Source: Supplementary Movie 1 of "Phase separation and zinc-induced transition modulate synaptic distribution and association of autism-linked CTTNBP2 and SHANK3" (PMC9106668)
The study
CTTNBP2 is a neuron-specific, cytoskeleton-associated protein linked to autism. It has an N-terminal coiled-coil region and a long C-terminal region predicted to be intrinsically disordered. The authors study the physical state of the protein in cells, in solution and in cultured mouse neurons, and test the effects of zinc and of autism-linked mutations.

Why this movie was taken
It is part of the basic description of the normal protein in living cells, before any test of mutations or zinc. COS1 cells, which do not make their own CTTNBP2, were transfected with CTTNBP2 fused to GFP. Green is the GFP-CTTNBP2 signal; brighter green means more tagged protein. There is no second marker, and no drug or zinc treatment is mentioned for this movie. It is a single panel of 300 frames, 200 by 200 pixels, with no visible clock or scale bar. The frame interval and pixel size are not stated for this movie.

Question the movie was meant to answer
How is GFP-CTTNBP2 distributed inside a living cell, and does that distribution stay the same or change over time?

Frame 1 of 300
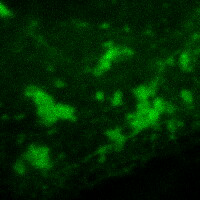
CTTNBP2 is already split between dense bodies and a dilute pool in this COS1 cell. In neurons, earlier work places it at dendritic spines, where it binds the actin regulator cortactin, and along dendritic microtubules, which it can stabilise (PMC7654188). Its coiled coil lets molecules oligomerise, and its long disordered region could add many weak contacts, so the protein could plausibly condense without a membrane. COS1 cells make none of their own, so whatever forms here reflects the tagged protein, probably at raised concentration, working with general cell machinery. That machinery can include partners it uses in neurons: cortactin is made in most cells, and in COS cells CTTNBP2 binds F-actin soon after plating and later favours microtubules (PMC4706964).

GFP-CTTNBP2 is concentrated in small, compact puncta and in larger, branched or lobed patches, while the surrounding cytoplasm holds only a weak signal that falls away at what is probably the cell edge. Faint strands run near that edge and out from some patches, suggesting that part of the protein lies along cytoskeletal fibres, though no marker identifies them. The lobed outlines are not those of free, round droplets; they could be condensates held on fibres, clusters of smaller bodies, or stiff aggregates. One frame cannot separate these. What will is whether the bodies move, fuse, split or exchange material, or simply stay put.

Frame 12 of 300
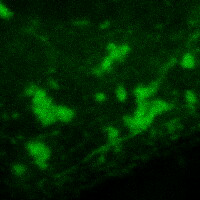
The CTTNBP2 bodies are deforming while staying roughly where they are, which argues against rigid aggregates and fits soft assemblies held by something in the cytoplasm. The big patch nearest the cell edge reshapes progressively: a cleft opens between its trunk and side arm, and the arm lengthens outward, yet the patch stays in one piece. The branched patch deeper in the cell shortens one of its arms, and an elongated body beyond the large patch becomes compact and nearly round. That rounding could reflect surface tension, but rotation or tilt out of the focal plane would look similar.

Faint CTTNBP2 strands still run from the large patch and along the edge, now more continuous, and the nearby small patch sits on one. Probably the patches adhere to fibres whose small movements pull them into branched shapes against any tendency to round up. The small isolated puncta shift only slightly, and no clear fusion or complete split is visible, so liquid-like behaviour remains unproven.

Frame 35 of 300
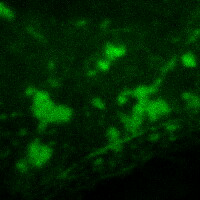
CTTNBP2 bodies are now joining and pinching apart, behaviour expected of soft, cohesive material more than of stiff aggregates. The branched patch deeper in the cell thins between its lobes, step by step, into a row of a larger head, a compact body and a faint bead, with only a dim link left between the first two. Liquid threads break up this way, though pulling along a hidden fibre could do the same.

Beside the large patch near the edge, a separate oval body bends and gains a thin bridge to the patch's upper part. This is contact and probably early joining, but the two have not merged into one rounded mass. Within that patch, the side arm loses its connection to the base late in the interval, yet stays attached to the middle of the trunk, so internal contacts are being remade. The persistent strands suggest that tethering keeps the outlines irregular. Movement through the focal plane could mimic some joins and gaps, and molecular exchange remains untested.

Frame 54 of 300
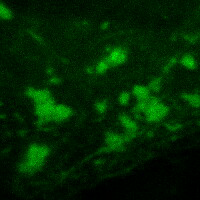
CTTNBP2 bodies are exchanging partners, both joining and separating, so the assemblies are cohesive but not fixed in composition. In the large patch near the cell edge, the lower lobe thins at its neck and separates, then links to the smaller patch on the strand below, while the trunk and its neighbouring lobe close into a broader mass. The bridge to the oval body stretches and breaks, leaving a compact oval, so the early joining I suggested there did not go on to fusion. The patch's long outer arm also breaks into a stub and a rod.

Elsewhere, a small satellite merges with its neighbouring patch into one elongated body, and the dim link between the deeper head and body refills. Pinching is therefore reversible here, at least in this focal plane. Merged bodies stay lobed, so relaxation is probably slowed by viscosity or by tethers to fibres that also pull necks apart; loose clusters of smaller bodies could behave similarly.

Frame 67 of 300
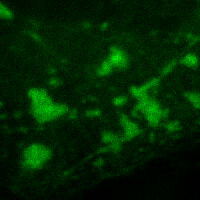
CTTNBP2 bodies now show two opposing tendencies: some relax toward compact shapes while others are drawn into straight processes. The isolated patch below the large branched one steadily loses its tail and becomes nearly round. This is the clearest sign so far of surface tension in a soft body, although a change of tilt could contribute. The branched patch above it also smooths, its lobes blending into a triangle before one arm tapers.

The large patch near the cell edge does the reverse. Its upper lobe and the dim stub beside it join into a narrow, straight arm, aligned with the rod and bright body beyond. CTTNBP2 is probably spreading or being pulled along a shared fibre, so adhesion can outweigh rounding there. The neighbouring oval briefly regains its bridge, then separates again, so contact alone does not ensure fusion. In the deeper patch, the faint bead at the end of the row disappears, either absorbed or out of focus.

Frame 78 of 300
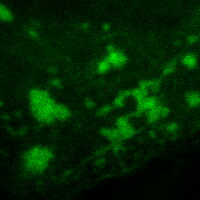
CTTNBP2 bodies near the cell edge are linking into an open network rather than collapsing into one drop. The oval body elongates toward the large patch and joins its upper part through a curved arm, a link that thickens and lasts, unlike the earlier brief bridges. The lobe below extends a thin process that reaches the trunk by the end, and it merges more broadly with the small patch on the strand. A separate rod approaches the oval and lines up with it.

These connections curve around dark spaces that stay open. CTTNBP2 may be wetting unlabelled fibres or organelles that exclude it, although a sparse cluster of small bodies could look similar. The large patch's straight arm bends into a hook, so any fibre guiding it is flexible or the attachment has shifted. Meanwhile, its trunk becomes notched into lobes. The deeper pair narrows again at its waist, and the rounded isolated patch gains slight corners, so relaxation toward a sphere is not steady.

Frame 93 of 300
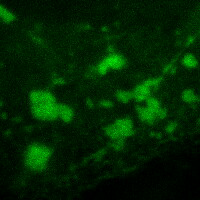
The CTTNBP2 network near the cell edge is partly coming apart into compact lobes, so the linking I described was a passing arrangement rather than a lasting trend. The thin process between lower lobe and trunk breaks early, and the lower lobe then draws in its side arm to become one broad mass. The oval's curved arm shortens into a compact knob but keeps its bridge to the trunk. Within the trunk, a small gap opens and widens, leaving the upper and lower parts barely connected; material probably withdraws from the neck into both lobes.

The deeper pair does the opposite: its waist fills and stays filled, giving one bent body, the most convincing coalescence there so far, though it has not rounded. In the branched patch, by contrast, the side lobe becomes rounder behind a narrowing neck. The hooked arm straightens again in line with the strand beyond, supporting attachment to a flexible fibre. Rounding, fusion and necking together fit viscous, tethered condensates, although shifts in focus could contribute.

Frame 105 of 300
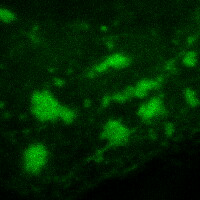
CTTNBP2 is being redistributed along preferred directions, giving elongated assemblies rather than one rounded drop. The barely connected trunk of the large patch separates completely early on. Its lower part draws together into a compact, oblique body, while its upper part, the oval and the approaching rod line up. The rod first shortens, then touches the oval, and all three become a nearly continuous chain that is still beaded at the end. The deeper fused body also stretches into a tapered tail of similar orientation without splitting.

The chain continues toward the strand beyond, so a shared bundle of fibres probably guides these bodies. Uniform stretching of the cell is less likely, because the isolated patch narrows along a different axis. The lower lobe takes in most of the dim patch beneath it, leaving a thin strand attached. The branched patch's side lobe also loses its narrow neck, so necking there did not lead to separation. Changes in focus could account for some dimming.

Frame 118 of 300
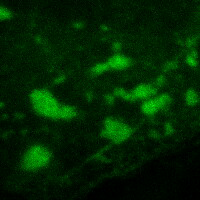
The CTTNBP2 chain is breaking into beads while its middle gathers into a thicker body, so the alignment did not stabilise it as one filament. The inner end bead separates first and the outer tip later, leaving a central body with a bent tail. Retraction of viscous material into the larger body could produce this, as could slackening or shifting of a fibre beneath. The neighbouring lower trunk stretches nearly parallel to the chain, and the two come close without clearly fusing.

The branched patch shows stronger coalescence: its side lobe blends broadly into the main body, giving a smooth bent shape that has not rounded. The deeper body draws in its faint tail, necks, then refills, again showing reversible pinching. The isolated patch becomes less elongated.

Beneath the lower lobe, the dim patch thins into a forked strand, which at times continues straight past the lobe's flank. This supports a body resting on a fibre, though its identity remains unknown.

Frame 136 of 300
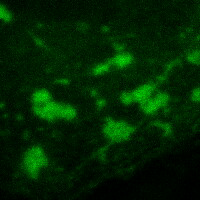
CTTNBP2 bodies that lay side by side now join. The chain's central body and the neighbouring lower trunk first touch at one end, and the contact broadens and persists, though a cleft stays open between their other ends. The central body's bent tail meanwhile shortens into a rounded knob, as expected if cohesive material flows back into the larger mass. Beyond it, the separate beads link into a thin, nearly continuous strand leading to the joined bodies, probably because CTTNBP2 spreads along the same fibre. Two dim bodies near the cell edge also connect into a curved strand.

The coalescence I described in the branched patch was not final: a notch deepens on its flank, and one end becomes a round lobe on a broad neck. The isolated patch also loses its rounded outline, drawing out a blunt tail and gaining an indentation. Surface tension alone would not cause this, so local pulling or obstruction probably reshapes even this body, although tilt or focus could contribute.

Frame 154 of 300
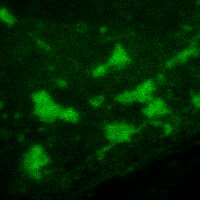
CTTNBP2 bodies keep redistributing material, as joins made earlier weaken while new ones form. The join between the central body and lower trunk near the cell edge narrows to a short neck, so that contact has not relaxed into one rounded mass. The knob I read as retracted material stretches out again into a tapered arm, meaning that retraction was temporary and local pulling or wetting probably competes with surface tension.

Along the outer strand, CTTNBP2 gathers into a thick rod that joins the body beyond, while the inner stretch thins to an isolated bead. This fits flow or dragging along a shared fibre, though tilt could contribute.

Deeper in the cell, the head takes in the faint satellite beside it and becomes a solid triangle, while its waist narrows again. The branched patch likewise absorbs its round lobe as its opposite arm necks. Coalescence and necking within one body suggest soft material whose shape is set by several attachments, although molecular exchange remains untested.

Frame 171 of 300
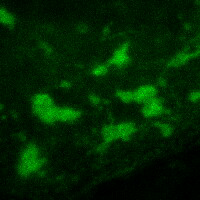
CTTNBP2 bodies are thickening some of their necks while keeping others thin, so neck width does not progress steadily toward either fusion or fission. In the branched patch, the narrowed arm refills soon after the start and ends as a broad process continuous with the main body, reversing the necking I described. The deeper pair stays joined only by a thin, sometimes barely visible thread, and its head draws out into a point.

Near the cell edge, the central body's arm first stretches to a fine taper, then shortens and thickens, while the contact with the lower trunk stays narrow before broadening late. Viscous flow back toward the body, once a pull relaxes, would explain this. Midway, the outer rod briefly sends a thin tail through the isolated bead toward the central body, then loses it, supporting a shared track. The lower lobe takes on a two-lobed outline as its strand beneath thickens and shortens, so local attachments probably still resist rounding; tilt could contribute.

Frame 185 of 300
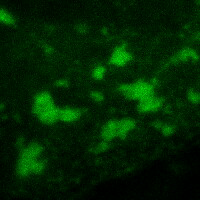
Splitting of one CTTNBP2 body is followed by rounding, the sequence expected when a soft, cohesive thread breaks. Deeper in the cell, the thin thread joining the pair gives way early and does not return. The smaller body then contracts from an elongated to a compact shape while the head draws in its point, probably because surface tension is no longer opposed by the link. A thread out of focus cannot be excluded.

Near the cell edge, the central body takes its arm into a broad oval, then draws out a shorter taper, while its contact with the lower trunk broadens by the end. Coalescence is advancing there, but local pulling or wetting still shapes the surface. The outer rod arches and again sends a thin strand to the bead beside the central body, further supporting a shared flexible track. The isolated patch instead becomes deeply notched, and the branched patch's arm necks without separating, so tethers or obstacles probably still prevent rounding.

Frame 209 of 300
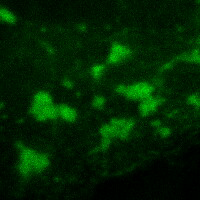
Brief contact followed by recoil is now visible between two CTTNBP2 bodies. The small body below the deeper pair stretches toward its nearest neighbour, which sends out a point to meet it, and a dim bridge joins them for about three frames near frame 202. The bridge then gives way, and the small body draws back through a three-cornered shape and ends nearly round. A pull that lets go, with surface tension then restoring the shape, would explain this, and it shows again that contact need not lead to fusion; a passing faint body could look similar.

Near the cell edge, the advancing coalescence I described does not hold: the contact between central body and lower trunk stays broad at first, then narrows to a neck, while the central body's blunted arm draws out again into a knob. The outer rod spreads into a long, thin strand reaching toward the central body, then gathers a bead along it, as expected of soft material wetting a fibre.

The isolated patch fills its notch and becomes a triangle, taking in the satellite at its corner, so that notch was not a fixed obstacle. The branched patch's arm contracts late into a compact lobe behind a neck, still attached.

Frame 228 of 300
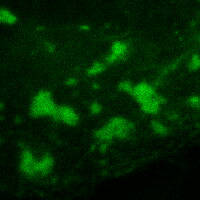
Two CTTNBP2 bodies near the cell edge are now coalescing broadly: the neck between the central body and lower trunk widens until they form one oblique mass. As they join, the central body's arm gathers into a knob on a narrowing neck, still attached at the end. Cohesive material probably flows into the larger body while an attachment holds the knob back. Two small neighbouring bodies also merge early into one oblong body and stay joined.

The deeper pair corrects my earlier reading of a split followed by free rounding. Its members taper toward each other, align and are dimly linked from the start of the interval; the link is strongest around the middle, then weakens without being clearly lost. A shared fibre or a residual thread probably still couples them, though focus could alter the link's visibility.

The isolated patch first notches on its lower side, then fills there and opens a deep cleft opposite, ending U-shaped. A moving obstacle or changing attachments would explain this better than surface tension alone. The lower lobe's tail meanwhile breaks into beads, and the branched patch's neck refills.

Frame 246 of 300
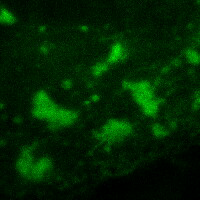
A small, isolated CTTNBP2 body now goes through the full sequence of stretching, necking and splitting, the clearest fission so far. The body beside the branched patch stays compact at first, then is drawn quickly into a thin, slanted rod, pinches into two unequal beads and ends as separate puncta along the same line. A pull along a fibre, followed by surface-tension breakup of the thread, would explain this. Together the beads hold roughly a third less signal than the parent, so some material may have left the focal plane or dispersed.

The larger bodies instead consolidate. The branched patch's waist fills into one bent mass, the lower lobe draws in most of its side arm, and the central body's knob shortens into a tapered corner. The deeper pair keeps its dim link throughout, and the link brightens late, supporting continued coupling. The outer strand breaks into dim beads. The isolated patch keeps its cleft, and the base joining its arms dims, suggesting a lasting obstacle or attachments that prevent closure.

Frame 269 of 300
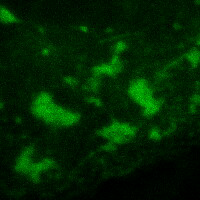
CTTNBP2 is shifting within the deeper pair, so the link there carries material as well as tethering the two bodies. The neck first becomes continuous, then about midway the head empties into it: the waist swells into a broad mass while the head shrinks to a small lobe on a thin stalk. Flow through a soft bridge would explain this, although tilt could contribute.

The two puncta I called the clearest fission rejoin within a few frames into one hooked body that reaches toward the pair, so that split did not last. This body then beads again, briefly meets a dim extension from the pair, and ends as a short rod, probably still held on a shared fibre.

The central body near the cell edge fully absorbs its knob, and the branched patch smooths into a bent rod, as cohesion predicts. The isolated patch shows both tendencies: CTTNBP2 refills the base of its cleft, yet the patch becomes three-armed. The lower lobe turns angular, so local attachments or obstacles probably still override rounding. The outer beads reconnect into a continuous strand, further supporting a persistent track.

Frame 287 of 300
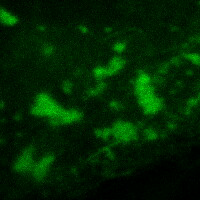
CTTNBP2 bodies are separating where their links thin, and several of the resulting parts round up, as soft, cohesive material should. In the deeper pair, the stalk to the small head breaks early, and the head contracts into a compact body while the swollen waist stretches into two broad lobes. The isolated patch goes from three arms to a V as its cleft deepens, ending as two lobes joined only by a dim base. Attachments probably pull its arms apart, though tilt could hide a bridge.

The short rod nearby moves steadily toward the central body, fast at first and then nearly stopping, and becomes a rounder punctum. Transport along a fibre, or release of a stretched tether, would explain this better than random jiggling.

The lower lobe reverses its angular shape, rounding its main mass behind a beaded arm, with a forked strand beneath. The branched patch's smooth rod did not last: its waist narrows quickly, then partly refills. The central body elongates without splitting, and the outer strand beads again late.

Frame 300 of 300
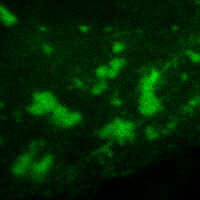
CTTNBP2 bodies keep remodelling to the end of the movie without settling into round drops. The lower lobe absorbs its beaded arm: the gaps fill by about midway, leaving a broad wedge, as cohesive flow would produce, while its corners and the forked strand beneath suggest continued attachment. The central body does the opposite late on, narrowing at its waist and drawing out a knob in line with the outer strand, probably pulled along that shared track.

In the deeper pair, the swollen part beads into three joined lobes. A dim body below brightens, joins it through a neck around the middle of the interval and stays linked to the end, though the two have not merged into one mass. The isolated patch's arms stay nearly separate, one sprouting a faint curved extension. Its total signal is now about a sixth lower than at frame 209 while the other large patches have not dimmed, so part of it has probably left the focal plane. The punctum that had approached the central body creeps a little closer, then stops by about midway, which fits a released tether at least as well as sustained transport.

Overall, CTTNBP2's division into dense bodies and a dilute pool persists while body shape and connections change. This fits viscous, tethered condensates, but focus shifts and untested molecular exchange leave liquidity unproven.

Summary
CTTNBP2 is split throughout between dense bodies and a dilute cytoplasmic pool, with faint strands near the cell edge. Its oligomerising coiled coil and weak contacts from its disordered region could plausibly build such bodies, while attachment to fibres would keep them irregular. Time is given in frames, as the interval is not stated.

The large patch near the edge is one branched mass at frame 1, an open network by frame 78 and separate lobes by frame 105. Its parts join side by side around frame 136, coalesce into one oblique mass by frame 228, and are drawn out with a waist at frame 300. The lower lobe takes in neighbouring material by frame 136 and persists as a broad wedge. The isolated patch takes in a satellite around frames 36–41 and becomes nearly round by frame 78. It is U-shaped by frame 228, partly refills its cleft around frames 256–268, and is nearly divided at frame 300. The branched patch repeatedly necks and refills. Cohesion and local pulling probably compete, so no large body settles into a stable sphere.

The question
The movie answers this clearly for distribution and its change, but only partly for physical state. GFP-CTTNBP2 is concentrated in puncta and larger lobed patches, with weak diffuse signal and faint strands (frame 1). This overall division lasts to frame 300: the bodies hold close to a third of the cell's signal from start to finish. The main patches stay in roughly the same regions, but their shapes and connections change continually: compare frames 1, 78, 136, 228 and 300. Lasting fusion (the satellite, frames 36–41), rounding (frames 54–67), joining (frames 209–228) and splitting (frames 236–246, reversed by 248; frame 272, still apart at 300) fit soft, cohesive condensates better than rigid aggregates. Focus changes cannot be excluded: the isolated patch loses about a sixth of its signal from frame 209 to 300 while the other large patches do not dim. Molecular exchange was not measured here, so this movie alone does not prove liquid behaviour. In the study's separate photobleaching movie of the normal protein, a dark spot made inside one body fills in within about 15 frames, which supports internal mixing in that body.

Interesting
The outer strand repeatedly beads and reconnects along much the same line (frames 105, 136, 246–300), and bodies align with it. CTTNBP2 may wet a fibre. In other work on COS cells it binds F-actin soon after plating and later favours microtubules, which it can bundle (PMC4706964), so a microtubule bundle is the better guess. I am moderately confident of a track, but less so of its identity. Co-imaging tubulin and actin, then depolymerising each, would test this.

Many joins and splits reverse, and the patches do not collapse into fewer, larger drops: there are five or so large bodies at the start and at the end. Tethers may limit coarsening, but slow material could too. In one of the study's movies of the protein in solution with a crowding agent, droplets that join also keep a lobed outline for the rest of the recording. Confidence is moderate. Volume imaging with fusion and fission counts, with and without cytoskeletal drugs, plus photobleaching recovery, would separate tethering from slow material.

The isolated patch opens a cleft by frame 228 that partly refills and reopens, and the network at frame 78 curves around dark spaces. Organelles excluding CTTNBP2 may shape these bodies, or opposing pulls may part them. Confidence is low. Organelle markers or correlative electron microscopy would show what occupies the gaps.

